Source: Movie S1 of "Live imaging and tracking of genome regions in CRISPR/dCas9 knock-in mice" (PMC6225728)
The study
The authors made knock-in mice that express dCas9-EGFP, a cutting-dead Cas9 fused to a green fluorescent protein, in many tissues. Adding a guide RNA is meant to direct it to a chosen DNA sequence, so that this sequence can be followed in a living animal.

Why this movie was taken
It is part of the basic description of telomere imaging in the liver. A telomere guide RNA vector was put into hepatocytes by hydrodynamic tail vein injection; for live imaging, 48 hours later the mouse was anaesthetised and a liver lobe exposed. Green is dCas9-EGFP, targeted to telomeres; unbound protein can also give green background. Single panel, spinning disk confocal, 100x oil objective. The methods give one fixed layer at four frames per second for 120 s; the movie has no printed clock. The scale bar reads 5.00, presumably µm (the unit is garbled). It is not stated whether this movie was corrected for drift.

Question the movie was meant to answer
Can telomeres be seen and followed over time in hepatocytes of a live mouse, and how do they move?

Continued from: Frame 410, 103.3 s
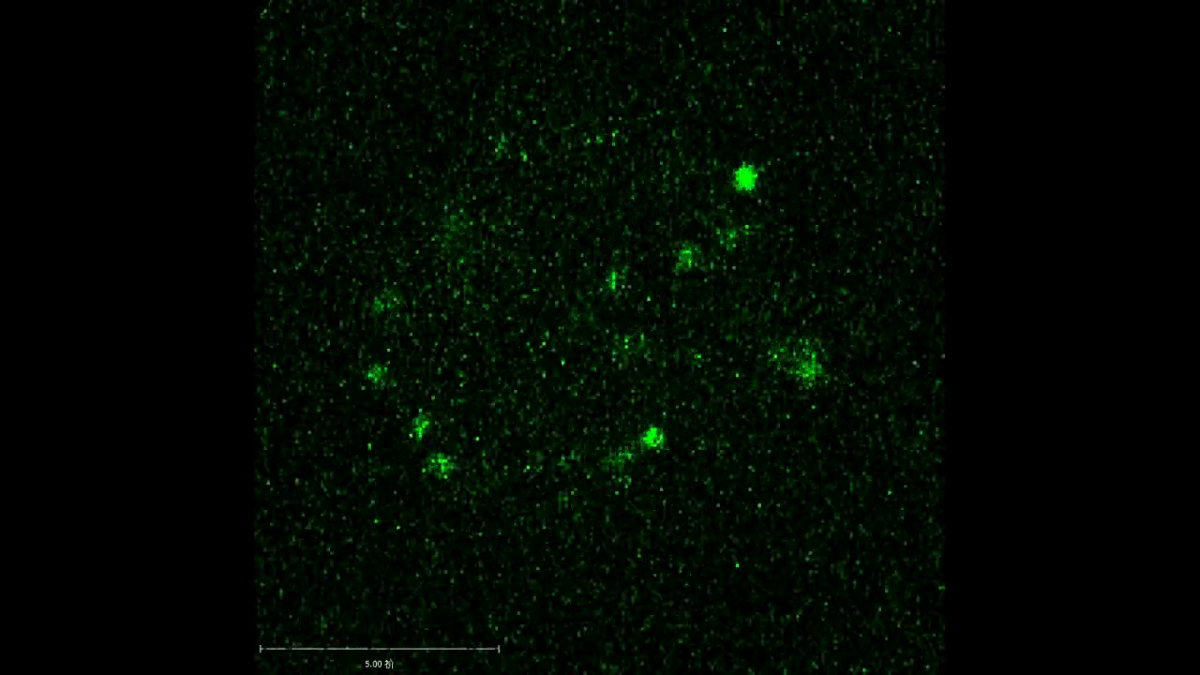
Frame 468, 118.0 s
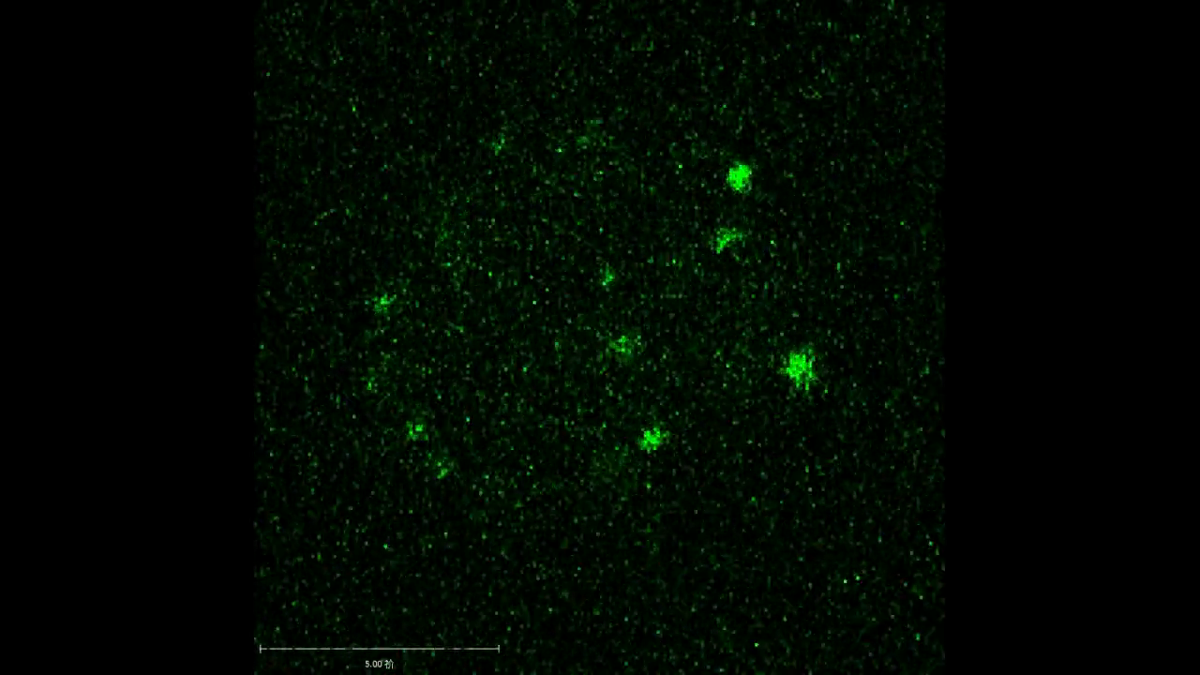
The chromosome ends are still confined at the end of the two minutes, and several change places in focus rather than in territory. In the pair below the strongest telomere, the partner is clear until about 110 s and falls to less than half its signal by 118.0 s, while the nearer end roughly doubles. The large focus at the nuclear side becomes brighter and more compact, and the lower central and uppermost far-side ends brighten with it, as the lower-edge telomere's dim neighbour, distinct about 0.8 µm away until about 111 s, and three other far-side ends dim. Ends lying above and below the layer would respond in these opposite ways to one small shared axial shift, so independent chromatin motion is not required; uniform bleaching cannot brighten foci. The pattern resembles the opening seconds, as if the nucleus had returned toward its starting depth.

Sideways, the strongest and upper central telomeres drift together by about 0.1 µm, probably slight nuclear drift. The lower-edge telomere hardly follows, because it is still relaxing from its earlier approach to its neighbour. The strongest ends thus remained trackable throughout, while fainter ones needed several moments to be compared.

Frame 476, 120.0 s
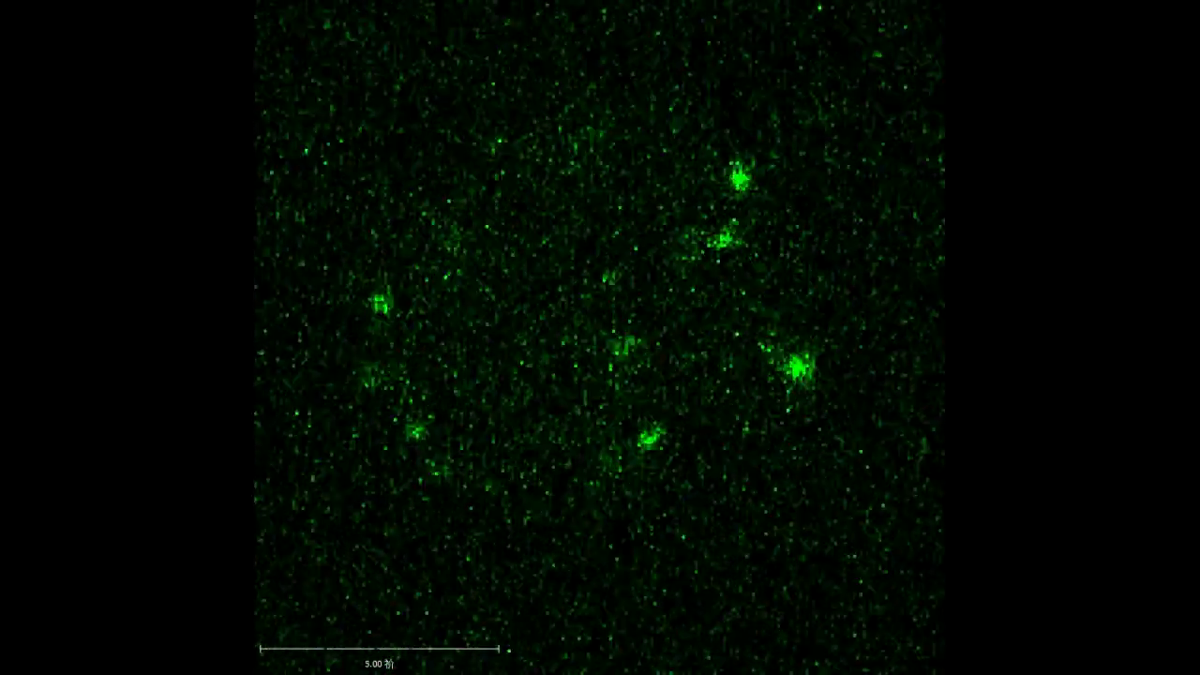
The chromosome ends stay where they were over the last 2 s, as expected for telomeres held by their own chromatin fibres. The strongest upper telomere, the large focus at the nuclear side and the lower-edge telomere each move less than about 0.1 µm, within their flicker.

In the pair below the strongest telomere, the nearer end remains clear and the partner stays faint, about 1 µm away. Its signal flickers from moment to moment but stays above the haze, so photon noise hides a weak focus that was never lost, probably because it sits at the edge of the focal layer.

Overall, the movie shows that labelled ends can be followed in a living liver for two minutes, in small territories with only slow sideways drift. Local motion is unequal: the lower-edge telomere moved back and forth by 0.2 µm and more relative to the others, while most ends stayed within about 0.1 µm of their shared path. One fixed layer cannot fully separate telomere motion in depth from whole-nucleus motion, but the simultaneous, opposite brightness changes across the nucleus favour the latter.

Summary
In a living hepatocyte, the guide RNA probably gathers many dCas9-EGFP molecules on each long telomeric repeat, so the chromosome end outshines unbound protein. Each end is attached to its own chromatin fibre, which would explain why about a dozen foci kept the same arrangement for 120 s.

The nucleus drifted slowly sideways. All clear ends moved about 0.35 to 0.5 µm the same way by 120 s, with no detectable rotation, and most distances between them changed by no more than about 0.1 µm.

Against this drift, the lower-edge telomere moved on its own. Its spacing from its dim neighbour swung from 1.0 to 0.77 µm at 27 to 35 s and from 1.05 to about 0.65 µm at 75 to 99 s, each time returning at least partly without merging. Meanwhile two sets of ends brightened and dimmed in opposition (4 to 10, 40 to 44, 57 to 73 and 110 to 120 s), so a shared movement in depth is likelier than dCas9-EGFP loss. The haze and the upper central end lost roughly a quarter to a third of their signal, so mild bleaching is probable too.

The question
Largely answered for one layer. Telomere-like foci are visible in a live mouse, and the strongest can be followed throughout. Fainter ends flicker in single frames but persist when several are averaged. No second telomere marker or control guide confirms their identity here.

The ends stay confined relative to one another. Most of their net sideways displacement is shared, so it reports movement of the nucleus, tissue or stage. Local motion is clear for the lower-edge telomere, best seen between 75 and 102 s, and small for most others. In human cancer cells, calm telomeres move less than 0.37 µm in 100 s in three dimensions [PMC2585561]; these ends are similarly restrained sideways. Unrestrained mouse liver moves about a millimetre with each breath [PMC3313950], but the strongest ends share no frame-to-frame step above about 0.01 µm, so the lobe was held very still or the movie was corrected, incompletely given the remaining drift.

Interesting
1. The nucleus probably shifted in depth and returned. At 0 and 120 s the large focus is compact and the nearer end of the upper pair outshines its partner; near 64 s this reverses, and ends across the nucleus change together. Moderate to good confidence; tilt or deformation could contribute. Rapid z-stacks with a nuclear marker would test it.

2. Four ends form an arc along one side, within roughly 0.3 to 0.7 µm of the edge of the averaged haze, perhaps beneath the nuclear envelope. The position near the edge is fairly clear, but attachment is not shown, and human cancer cells showed no slower telomeres there [PMC2585561]. Lamin B1 co-labelling, compared with random positions, would test it.

3. The large focus contains a bright core and at least two weaker components, about 0.4 and 0.65 µm away. They could be clustered ends: mouse pericentromeric repeats gather into chromocentres [PMC9616805], and most mouse chromosomes have one telomere beside them. Nonspecific accumulation remains possible. TRF1 and major-satellite co-labelling, and a non-targeting guide, would separate these.

